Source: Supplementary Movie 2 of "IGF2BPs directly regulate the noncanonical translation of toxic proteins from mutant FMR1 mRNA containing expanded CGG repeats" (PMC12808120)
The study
The authors ask which proteins bind the 5'UTR of human FMR1 RNA with expanded CGG repeats, and whether they affect production of the polyglycine protein FMRpolyG. They use human cells and a new C. elegans model.

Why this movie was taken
It is one of four movies of worm motion, one per genotype (wild type, 99xCGG, imph-1Δ, and 99xCGG; imph-1Δ; imph-1 is the worm IGF2BP ortholog). This one is 99xCGG: worms carrying an extrachromosomal transgene with the human FMR1 5'UTR, 99 CGG repeats, fused to GFP. The view is a single panel, apparently transmitted light, with one worm and no fluorescence shown. It probably belongs to the thrashing assay, in which 3-day-old adults kept at 25 °C are placed singly in M9 buffer, given 1 min to settle, and their body bends counted for 1 min under a dissecting microscope. No clock or scale bar is printed; frame interval and scale are not given.

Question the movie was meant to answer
How does a worm of the 99xCGG genotype move, in body bending and its rate?

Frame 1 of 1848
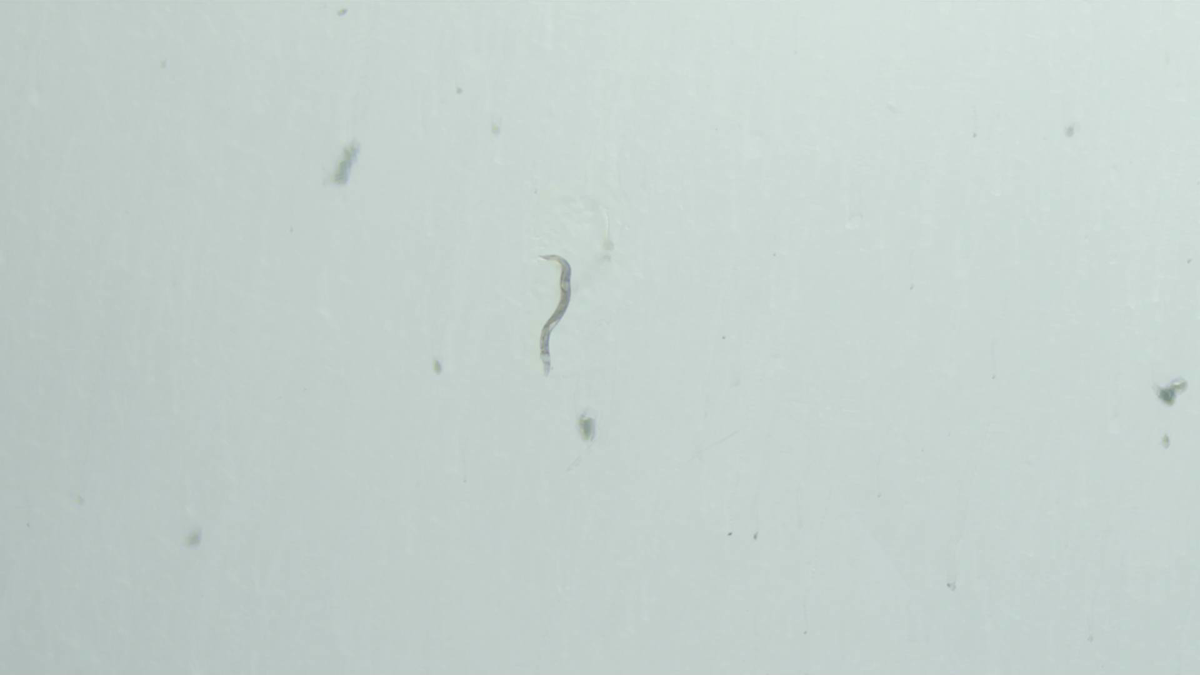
This adult C. elegans moves by bending its body with four quadrants of body-wall muscle pulling against a pressurised, elastic cuticle. From other work, cholinergic motor neurons contract muscle on one side while GABAergic neurons relax the opposite side, and stretch feedback helps pass each bend along the body. In liquid, adults normally swim with fast, shallow, C-shaped bends; on a surface they crawl with slower, tighter S-shaped waves.

The worm carries human FMR1 5'UTR with 99 CGG repeats fused to GFP, and its own imph-1 is intact. Repeat RNA, or FMRpolyG translated from it, could impair neurons or muscle, and bending rate is a readout of that whole circuit. It cannot say which tissue or which product is at fault, and because extrachromosomal arrays are often mosaic, transgene load may differ between cells.

Now the worm holds opposing bends along its length, a sharp one near the finely tapered end, probably the tail, and a gentler one toward the blunter, paler end, probably the head. Muscles on both sides can therefore hold it in a curve, so the body is not limp or straight. The S shape resembles crawling more than a typical swimming stroke, but one posture cannot reveal gait, rate or a defect.

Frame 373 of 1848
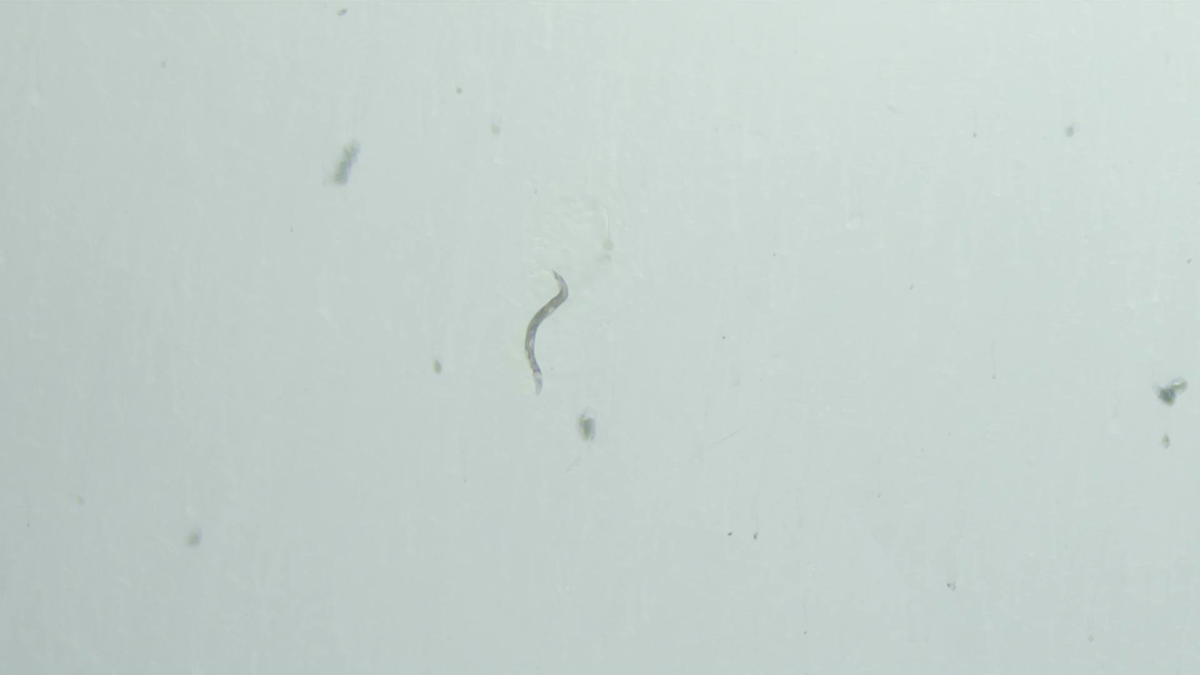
The worm is alternating contraction between opposite sides of its anterior body wall in a steady rhythm, and creeps about 0.16 body lengths forward, led by the blunter, paler end, which supports calling that end the head. The head completes seven full side-to-side cycles, one every 53 frames or so (about 1.8 s if the movie runs at 30 frames per second, which is a guess). Each bend starts at the head and reaches mid-body about 20 frames later, a head-to-tail wave that would push the worm forward, but it fades there and the tail hook keeps its side throughout.

Motor neurons and muscle on both sides are therefore working in the front half of this 99xCGG animal, while the rear holds a lasting one-sided bend. Most postures are S-shaped, yet when the head swings to the hook side the body passes briefly through a near C (around frames 17 and 217), so the S is partly the sum of a travelling front wave and a fixed tail bend. The body also turns about 15 degrees toward the hook side. A wave that never reaches the tail would give weak thrust; whether the repeats cause this cannot be told from one animal.

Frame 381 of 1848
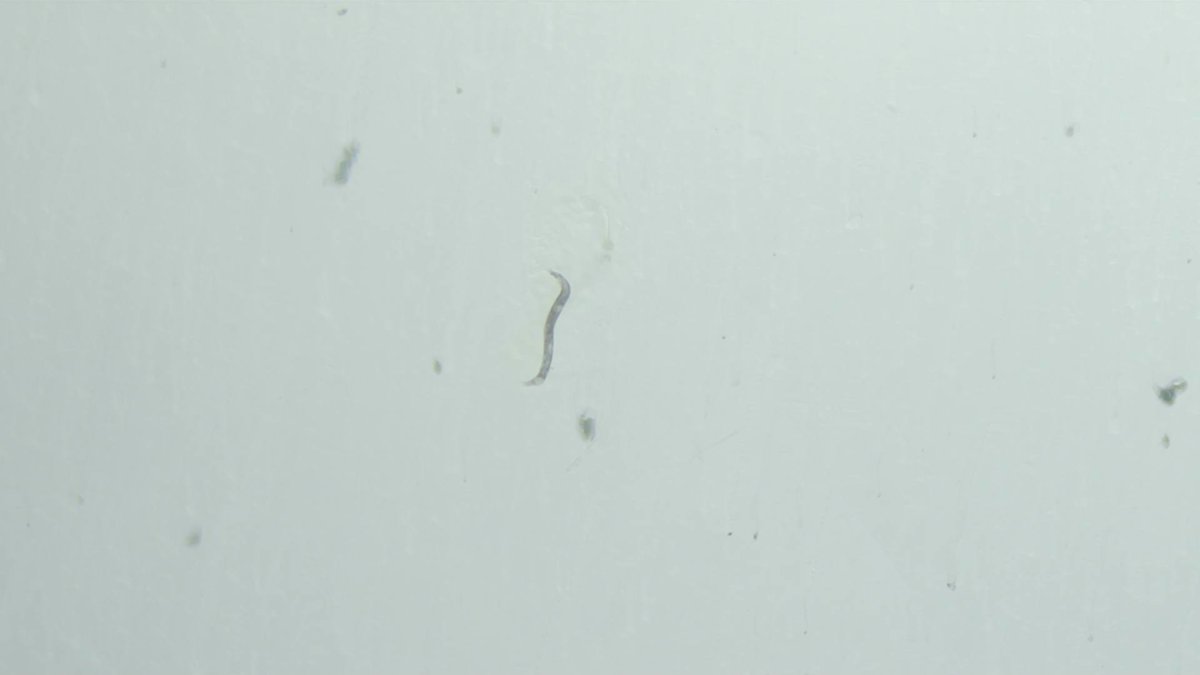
The worm drives a new bend at the head to the tail-hook side. Muscle on one side of the anterior body shortens as the opposite side lengthens, swinging the head from nearly in line with the body to a sharp hook. The mid-body bend nearly flattens, and what remains lies slightly nearer the tail, fitting a wave travelling head to tail. The tail stays bent to the same side and its tip hardly moves, so this stroke yields no clear forward progress.

These eight frames hold the fast second half of a swing that had already begun from the opposite side. If the 1848 frames span the one-minute count, which is a guess, that is about a quarter of a second, so the anterior muscles can bend quickly even though the whole cycle is slow: the worm spends much of each cycle near the ends of its swings.

With both ends now curled the same way around an almost straight middle, the worm again passes close to a C-shape, as it does when the head bends to the hook side. A slight counter-bend remains, so the gait is unresolved.

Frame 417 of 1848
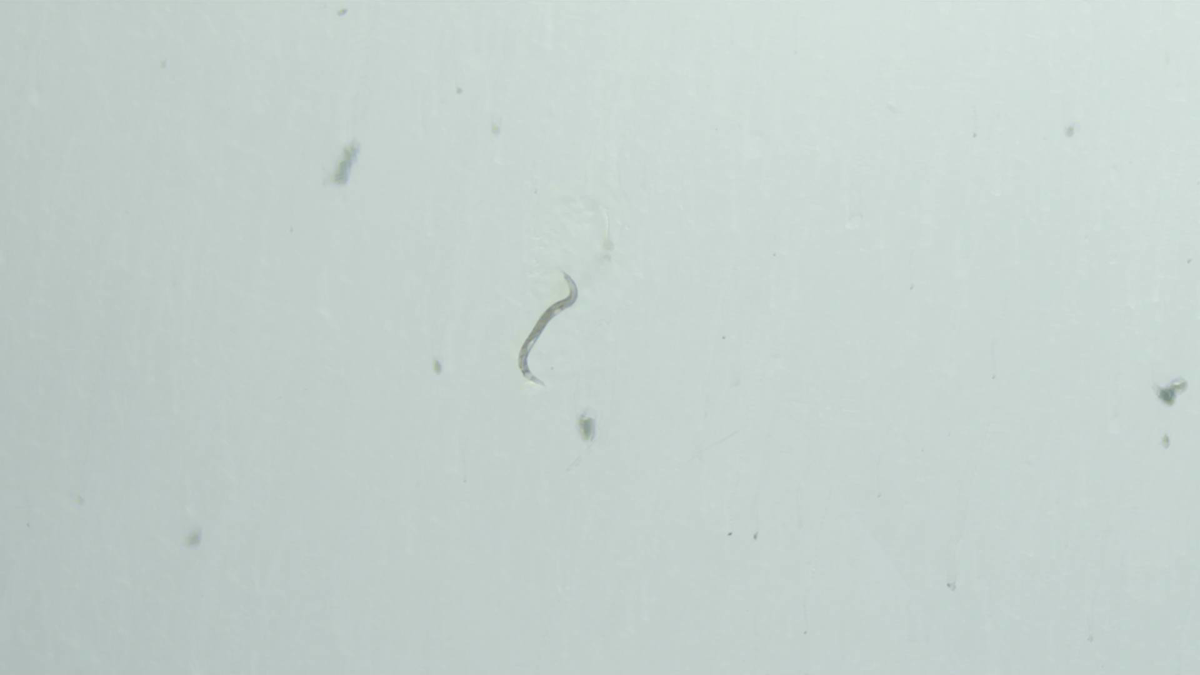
The worm completes one head swing by handing contraction from one side of the anterior body wall to the other. The bend begun at the head first deepens slightly, then broadens and shifts back toward the anterior trunk. The head swings out of it, crosses the midline about halfway through, and by the last moment the anterior body is deeply curved the opposite way. This supports a head-to-tail wave and shows that anterior muscle on both sides can still bend the body strongly.

The swing from one extreme to the other takes close to 28 frames, about one second on the one-minute guess, and it is a single reversal with no hidden beats. The tail stays hooked to the same side throughout, and the worm gains no clear forward distance. The wave therefore fades before it reaches the tail, which would limit thrust. The S shape is back, so the near-C posture was a passing phase of the bending cycle rather than a switch to swimming.

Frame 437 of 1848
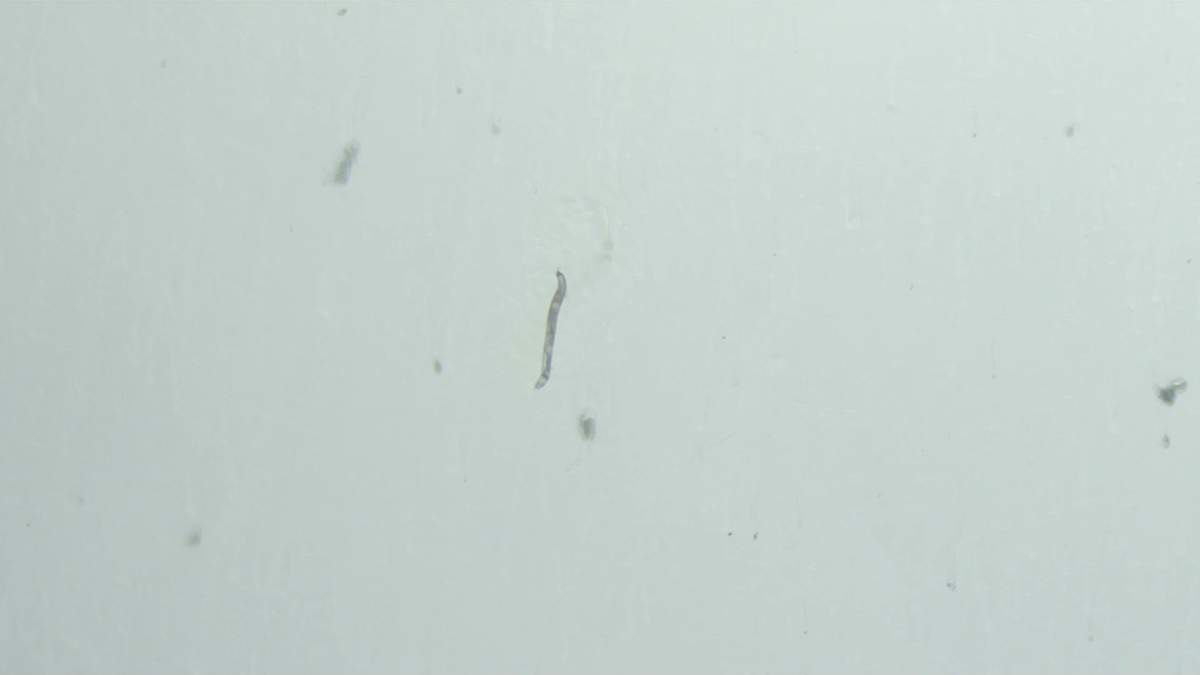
The worm unwinds its deep anterior bend and starts one to the opposite side, as contraction passes between opposing anterior muscles. The head straightens steadily and is then cocked slightly the other way, while a faint remnant of the old bend lies farther back. This fits a rearward wave that weakens as it travels, though muscle relaxation and cuticle recoil could also flatten the body.

The unwinding is one continuous movement with no hidden reversal, and this swing is among the slower ones so far.

Meanwhile the body appears to shorten to about 0.88 of its usual length and the tail hook seems to narrow from about 95 to 30 degrees, without changing side. The worm is therefore probably rolling or tilting part of its body out of the viewing plane, which hides curvature; the flattened hook is weak evidence that posterior muscle has relaxed. The worm makes no clear forward progress. The head tip also looks blunt here because of the tilt, so the identity of the head rests better on the bends that repeatedly start there.

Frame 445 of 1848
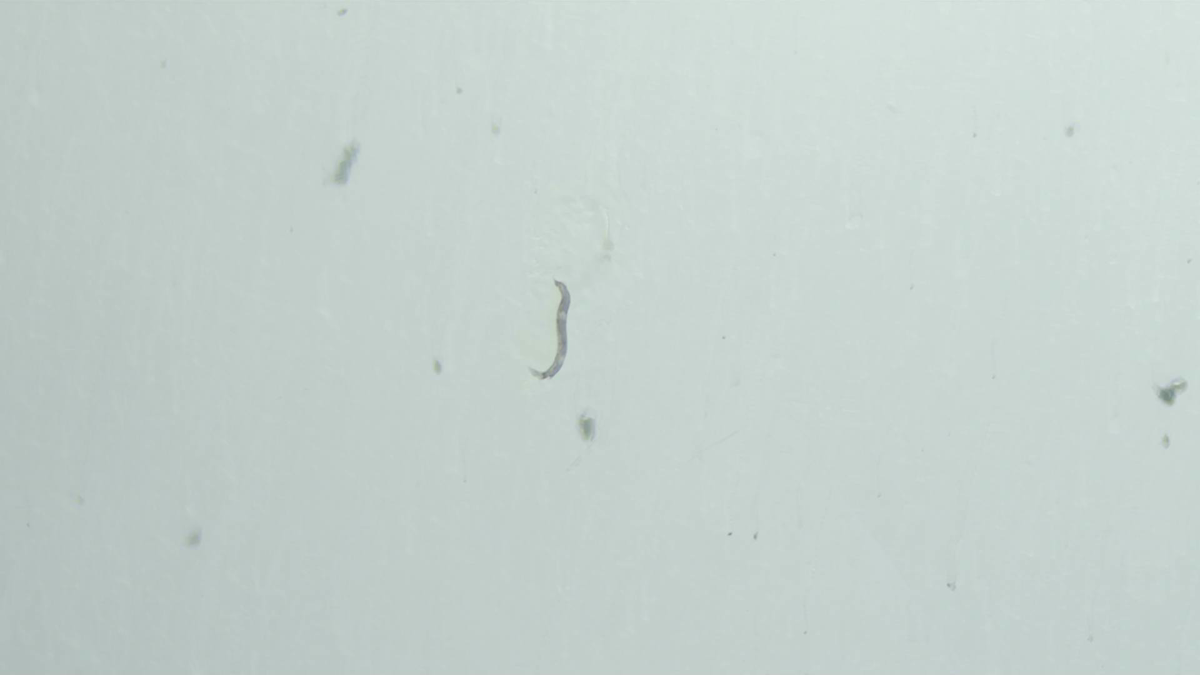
The worm deepens the bend it had just begun at the head. Anterior muscle on the same side keeps shortening, so a slight cock becomes a strong curve reaching into the anterior trunk within eight frames, ending a slow swing with a quick finish. The body still appears only about 0.86 of its usual length, so part of it remains tilted out of the viewing plane; the tail hook, on its usual side, seems to reopen from about 30 to 55 degrees, which may be the tilt starting to reverse as much as muscle tightening. The worm makes no clear forward progress.

With both ends curled the same way around a nearly straight middle, the posture closely resembles that of frame 381. The body has come back to the same phase after one complete head cycle of about 64 frames, roughly two seconds if the one-minute guess holds. That is about a third of the pace of the study's wild-type worm, whose bending cycle takes about 21 frames in its own movie.

The head tip again ends in a fine, pale point, so its identity rests on the bends that keep starting there and on the body's slow advance toward that end.

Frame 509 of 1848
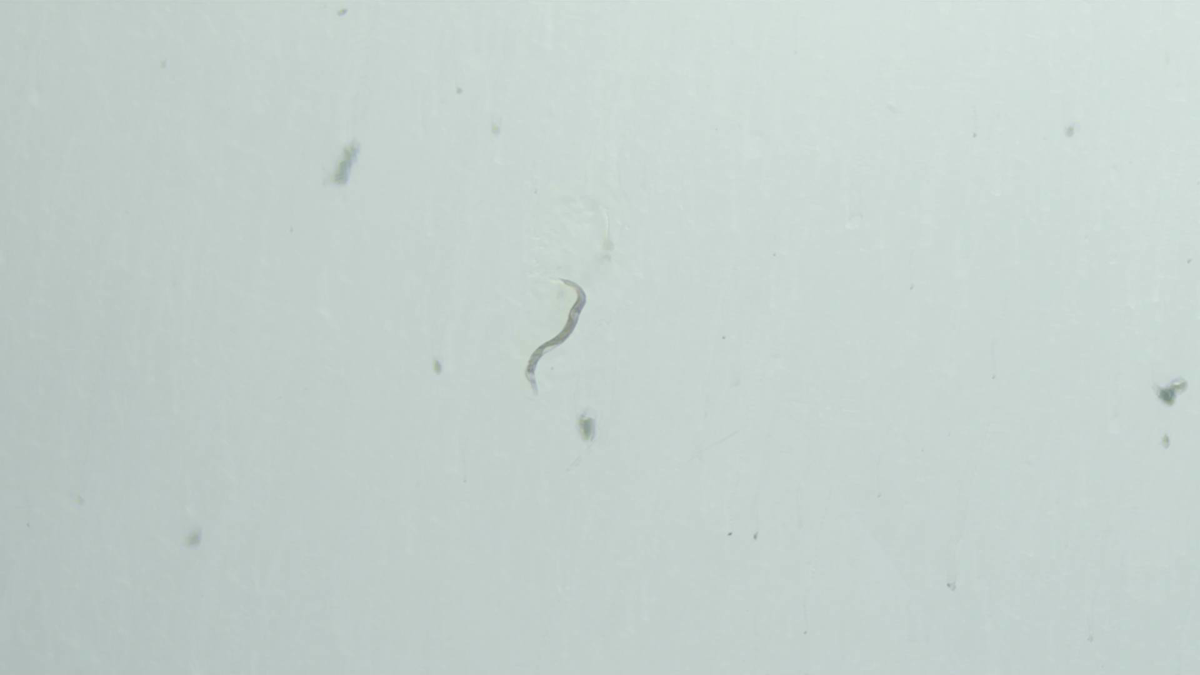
The worm hands contraction to the opposite side of its anterior body wall, so the head swings out of its hook and curves the other way. It then starts back, only reaches the straight position (around frames 485–493), and returns to a broad counter-bend by the last moment, restoring the S shape. The first swing is quick, largely done within about 15 frames, while the aborted one shows that the head rhythm sometimes fails to complete a cycle.

The bend launched at the head moves back into mid-body and stays there for roughly the last 60 frames of this interval instead of running on to the tail. The rear trunk carries a shallow bend the other way, so the body holds four alternating bends. A wave that stalls at mid-body would lose thrust before the tail.

The tail hook returns to about 90 degrees on its usual side as the body regains its full apparent length. Most of that change is therefore the worm coming back into the viewing plane, not evidence of stronger posterior contraction. The tail tip stays almost in place, and straightening accounts for most of the head's reach, so the worm gains little or no ground.

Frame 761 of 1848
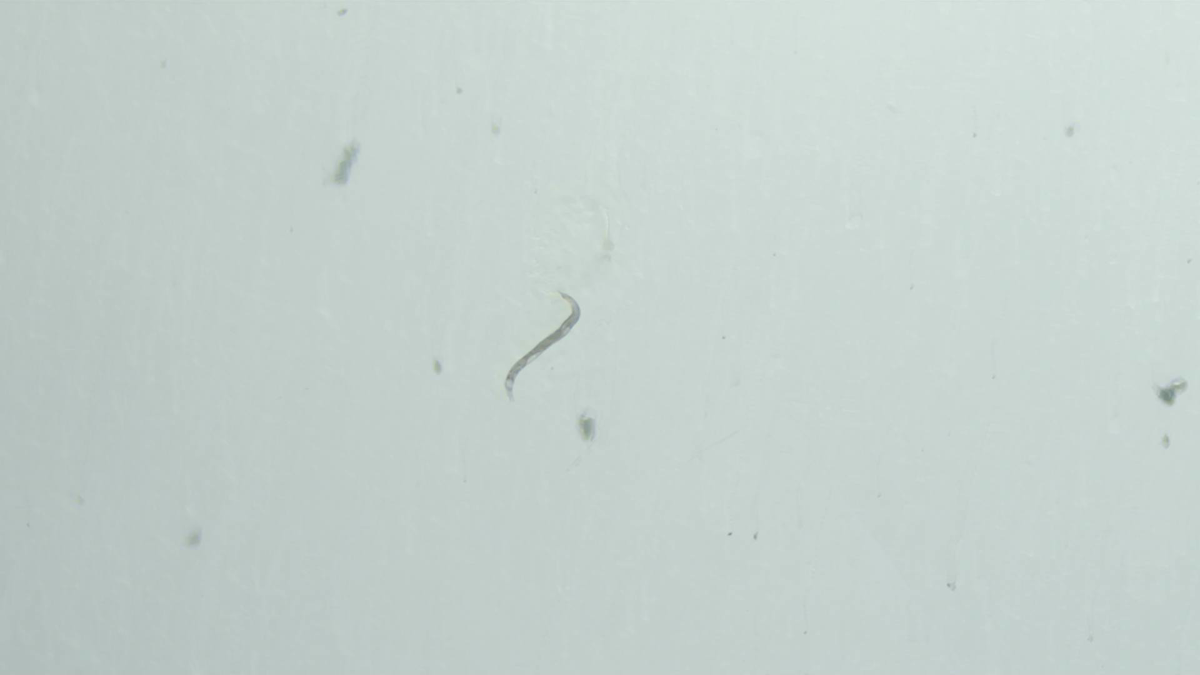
The worm keeps switching contraction between the two sides of its anterior body wall, and this time it gains a little ground. The head completes five full side-to-side cycles, again one every 53 frames or so (about 1.8 s on the one-minute guess), ending on its earlier side with the S shape restored. Each bend runs from the head into the trunk and fades around mid-body. By the end, the middle of the body is nearly straight and the anterior bend sits close to the head.

The tail end has shifted toward the head end by roughly a tenth of a body length, and the whole body advances by about the same amount. This strengthens the case for which end is the head and argues against a tail stuck in place. Yet the tail bend, about 90 degrees, never changes side and hardly moves with the head rhythm, so posterior muscle is holding a one-sided contraction, or the rear body is otherwise fixed in that shape. About 0.02 body lengths gained per cycle is weak thrust, as expected if the waves do not reach the tail; attributing that to the repeats needs more than one animal.

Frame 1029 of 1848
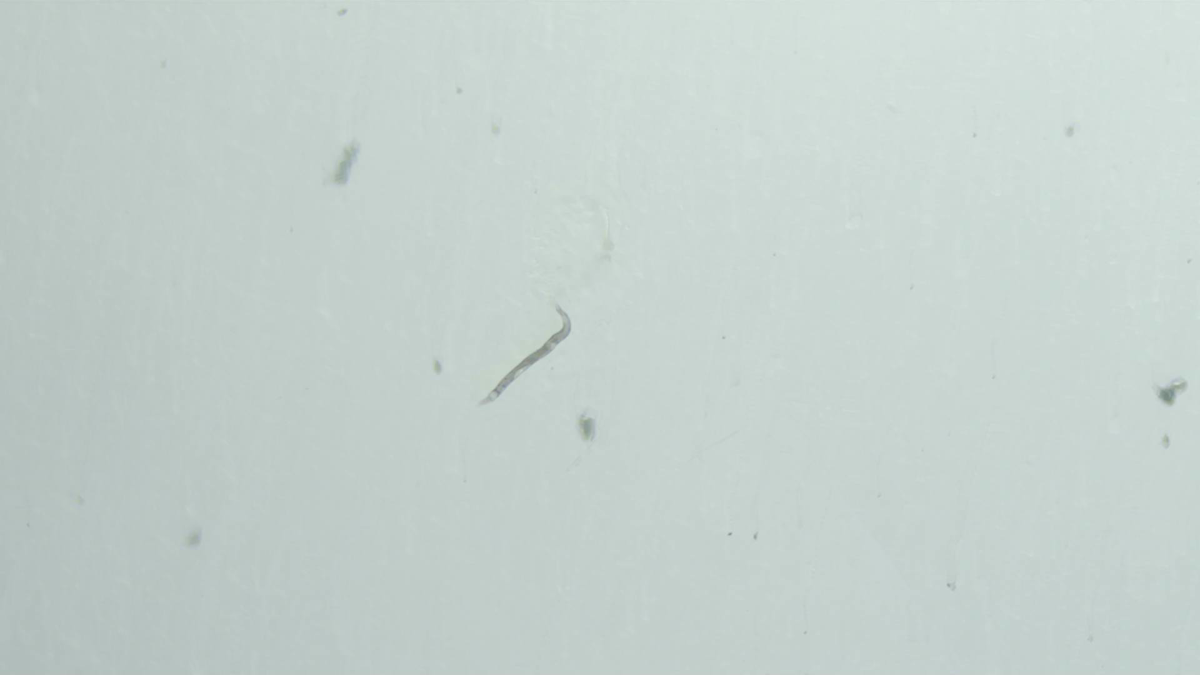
The worm keeps passing contraction between the two sides of its anterior body wall and creeps forward again. Its head completes five cycles, most of them 44–72 frames long, and ends almost in line with a straightened trunk. The body and tail follow by roughly a tenth of a body length, so some of the bending is converted into thrust, but only a little.

Through the middle of this interval the trunk holds extra alternating bends, with a counter-bend just ahead of the tail hook that lasts about 150 frames (around 5 s on the one-minute guess) while several head cycles pass. Muscle in the posterior trunk can therefore bend away from the hook side, but it does so as a slow, held bend, not as part of the head's rhythm. This fits waves that die out around mid-body, leaving the rear to drift between held shapes. These short, stacked bends look more like crawling than swimming; surface contact or altered motor control could each produce them.

The tail hook varies only between about 80 and 95 degrees and never changes side. A lasting posterior bias from the repeats is possible, but one animal's posture would look the same.

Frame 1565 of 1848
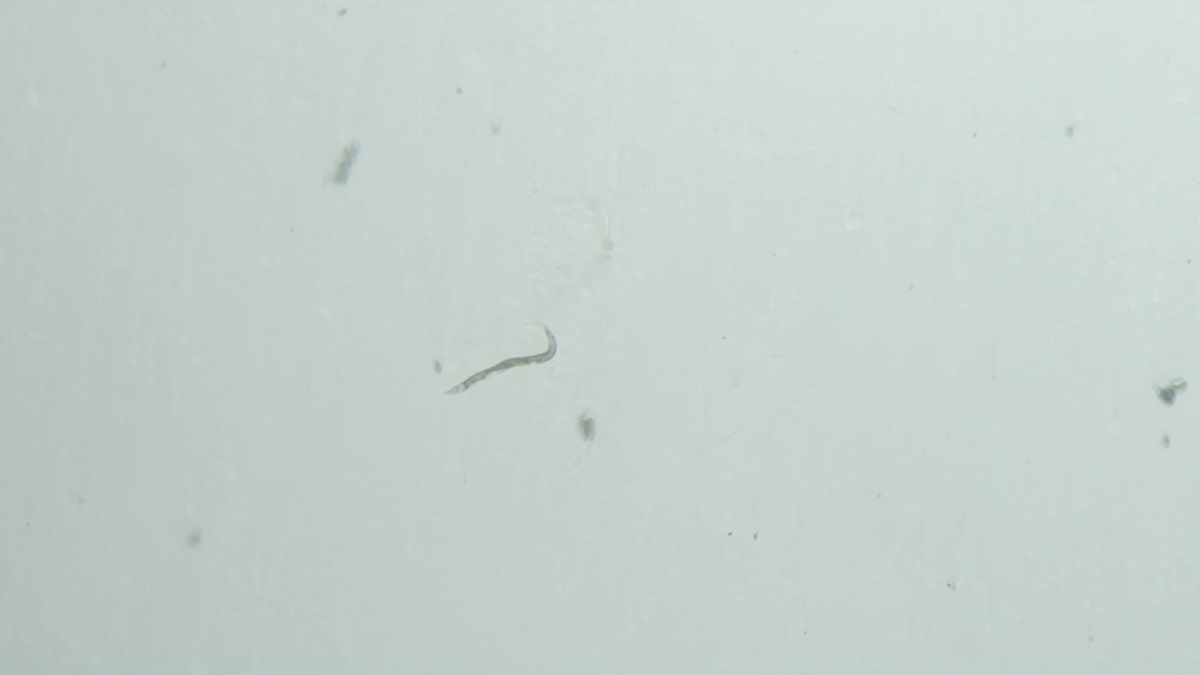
The worm keeps moving forward slowly and turns toward its hook side as it goes, by shifting contraction from side to side along the front of its body. The head makes about ten cycles in 536 frames (about 18 seconds on the one-minute guess), but the rhythm is uneven: most cycles last 32–64 frames, and from about frame 1337 to 1405 the head stays bent away from the hook side for some 70 frames before it swings back. The motor pattern pauses, then, without stopping.

For most of the second half of the interval the mid-body also holds a bend to the hook side, and the tail hook deepens from about 85 to 110 degrees before easing slightly. The contraction bias therefore strengthens and reaches farther forward, which may help explain the turn of nearly 20 degrees. The tail advances about 0.18 body lengths, so net thrust is weak, although contact with a surface could also limit it.

The tail hook never changes side, so this is a lasting posterior bias and not chance sampling. Uneven muscle drive, mosaic transgene expression or this animal's posture could each cause it.

